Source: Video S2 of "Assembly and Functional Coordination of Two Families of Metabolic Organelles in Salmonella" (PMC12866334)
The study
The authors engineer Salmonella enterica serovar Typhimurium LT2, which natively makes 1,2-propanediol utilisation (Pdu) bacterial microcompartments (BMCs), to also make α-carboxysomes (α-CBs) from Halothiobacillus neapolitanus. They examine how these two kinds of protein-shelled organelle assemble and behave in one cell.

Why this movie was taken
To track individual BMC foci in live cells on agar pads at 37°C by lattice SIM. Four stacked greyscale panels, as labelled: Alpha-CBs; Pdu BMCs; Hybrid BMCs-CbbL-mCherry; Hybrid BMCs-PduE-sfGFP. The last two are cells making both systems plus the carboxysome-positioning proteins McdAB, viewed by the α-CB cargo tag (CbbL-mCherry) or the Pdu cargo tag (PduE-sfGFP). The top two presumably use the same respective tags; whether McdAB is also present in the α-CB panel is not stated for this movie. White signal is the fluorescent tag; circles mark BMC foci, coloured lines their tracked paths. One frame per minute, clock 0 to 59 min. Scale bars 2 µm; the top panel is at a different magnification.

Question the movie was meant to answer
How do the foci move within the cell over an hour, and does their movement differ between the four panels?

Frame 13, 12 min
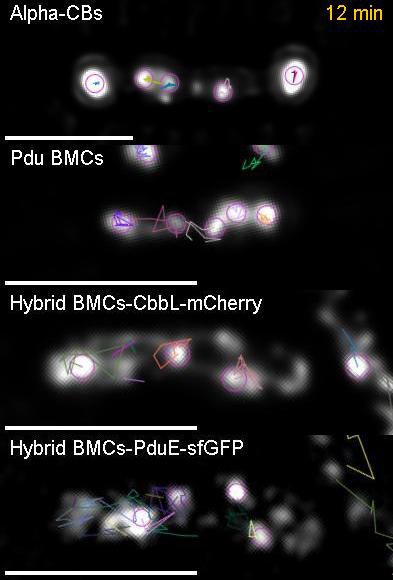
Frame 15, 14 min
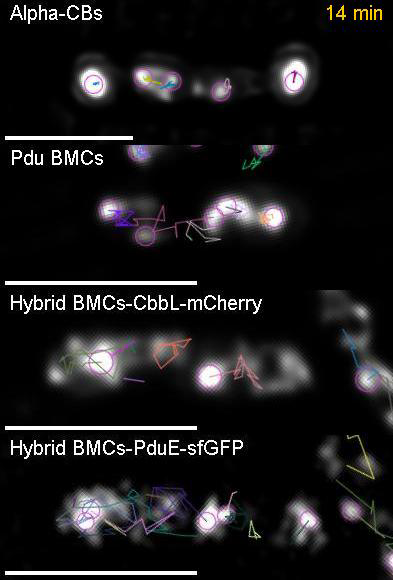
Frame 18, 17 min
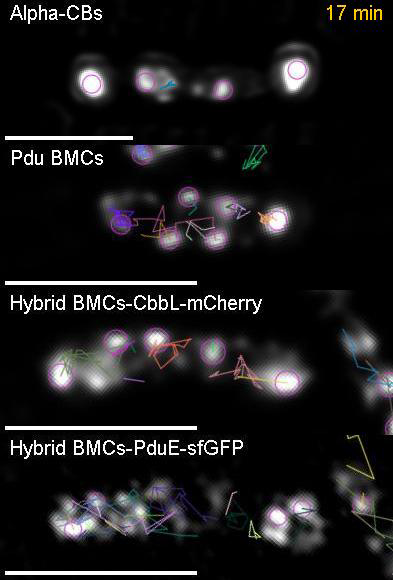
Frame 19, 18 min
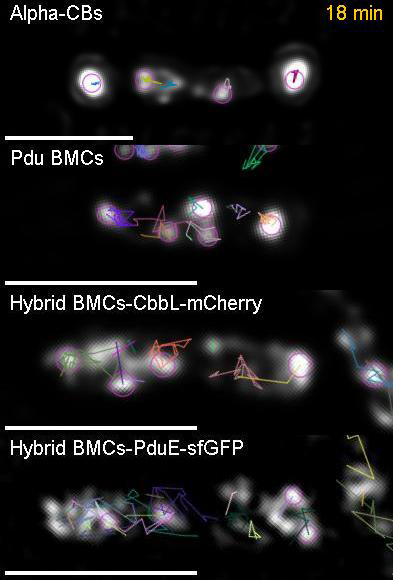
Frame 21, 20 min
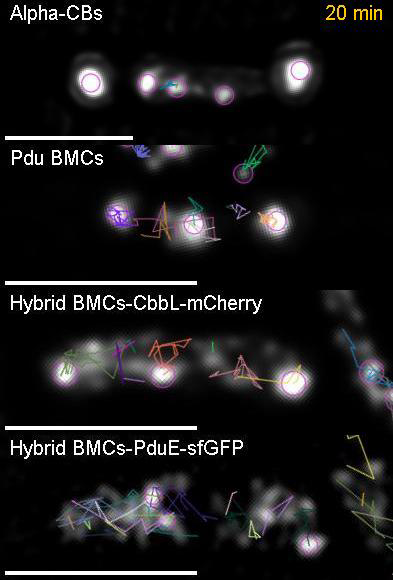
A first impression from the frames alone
CbbL and PduE share an organelle-like unit that moves together for minutes while other foci carry one cargo. Seen: midcell CbbL and PduE foci coincide around 12-13 min, shift together and back at 18-20 min, and make a roughly 0.5 µm excursion together by 28 min, within about 0.1 µm. End foci often mismatch, and a side focus loses its PduE partner between 54 and 56 min. Inference: shells may be touching or shared, with variable cargo ratios and reversible attachment. Sharing between an α-carboxysome and a Pdu BMC would bear directly on how shell proteins and cargo sort.

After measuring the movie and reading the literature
Some carboxysome and Pdu cargo foci stay paired
In one Salmonella cell making two kinds of protein-shelled organelle, a mid-cell spot of carboxysome cargo kept a spot of Pdu cargo within 0.1 µm for nine one-minute frames in a row, longer than chance gave, but the images cannot show whether the two cargos share one shell or sit in neighbouring shells.

Cells that build both carboxysomes and Pdu compartments could keep the two apart or let them join. The first reader noticed that, in the hybrid cell, a mid-cell carboxysome cargo spot (CbbL) and a Pdu cargo spot (PduE) coincide and shift together.

First, what fails or is missing. Single-tag controls and fast imaging do not exist for this movie. Displacements of paired spots do not correlate above chance, although that test is weak. Each channel's pattern is almost wholly rearranged every minute.

What is seen: the two panels show one cell, registered to about 0.05 µm. The cargo patterns match within each minute (0.254 ± 0.020), hardly at all a minute earlier or later, and removing drift leaves 0.240. Of 503 CbbL foci, 47.5% have PduE within 0.1 µm, against 31.6% after time shifts; the neighbouring cell gives 44% against 26%, so 2 of 2 cells. In the reader's window at midcell, 68% are paired against 34%. One automatically linked track stays paired in 9 of 9 frames, clock 18-26 min; none of 53 midcell time shifts exceeds 7. Runs at the left end and in the neighbour are no longer than chance. The 0.56 µm excursion by 28 min exists and both colours are there, but linking it to the earlier pair is a choice. The later side focus loses most of its PduE signal, once.

Leakage is unlikely: in Video S1 bright CbbL foci leave no synchronous green trace, and in Fig. 3b bright PduE foci leave diffuse CbbL diffuse.

What is untested: the cause. Touching shells, two hybrids held by the same positioning proteins, and one shell with both cargos look alike at about 0.1 µm. The paper's biochemistry speaks against common mixed cargo: hybrid BMCs-2 show no CbbL band and hybrid BMCs-1 essentially no PduCDE activity.

The source paper largely anticipates the idea. It reports shell exchange, mostly separate cargos (cargo-cargo 0.30 ± 0.22), occasional yellow foci, and a putative mixed-cargo hybrid BMC-3. It tracks each colour separately. What remains is the time-locked pairing; searches found no such joint tracking elsewhere.

Verdict: a real, partial, time-locked association in two cells and one lasting pair in one of them, adding dynamics to a possibility the paper raises from stills. Shared shells and reversible attachment are unproven.

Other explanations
1. Spectral leakage (about 6%). No single-tag controls are shown for this movie. Against: separate tracks and cameras. Red to green: in Video S1 bright CbbL foci leave no synchronous trace in green (0.008 ± 0.017; same-channel positive control 0.93). Green to red: in Fig. 3b bright PduE-sfGFP foci sit in cells whose CbbLS-mCherry stays diffuse (Pearson 0.24 ± 0.11), though in different cells and perhaps other settings. Cargo ratios vary widely among foci.

2. Shared drift, focus or stretch (about 4% as sole cause). Mode removal leaves 0.240 here but takes Video S1 from 0.081 to 0.008. Defocus brightens both only where both already lie.

3. Chance overlap in a crowded cell. It explains most individual pairings (32% expected of 47.5% seen) and the short runs at the left end and in the neighbour, but not the lag-0 excess or the 9-frame run.

4. Common confinement by the nucleoid, or both hybrids held by McdAB, without contact (about 35%, overlapping the best explanation). For: McdAB positions Pdu-based hybrids in ΔpduK. Against, weakly: correlation is also in the finest band (0.194), which is below true resolution.

5. Track overlays: inpainted, and differ between panels; unlikely.

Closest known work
Nearest: PMC12866334 (opened, the source). Same: strain, tags, static cargo-cargo overlap, proposed hybrid BMC-3. Left as new: minute-by-minute synchrony in 2 cells and one 9-frame paired run.
PMC9132943 (passages opened): Pdu shell and cargo assemble independently at poles; PduE and PduA colocalise; one organelle type only.
PMC10241942 (passages opened): several ParA/MinD systems position different cargos in H. neapolitanus; no pairing of two BMC types.
PMC12487888 (not opened, abstract only): Eut BMC assembly; one type.
Sturms et al. 2015, mixed Pdu/Eut compartments: known only as cited in the source.
Nine searches showed no joint live tracking of two BMC types.

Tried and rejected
Mean correlation without detrending: cell shape alone gives about 0.25 at lag 5, so detrended lag tests were used. Hand-picked midcell series, 11 of 14 within 0.1 µm, null mean 45%, maximum 10 of 14: replaced by the automatic run test, which needs no picking within the region. Joint displacement: null and low power. Frame 29 partner was missed by the mask and threshold at first (0.3-0.43 µm), found at 0.05 µm without the mask. Run test at the left end and in the neighbour: no excess. Fig. S5 images could not be opened.

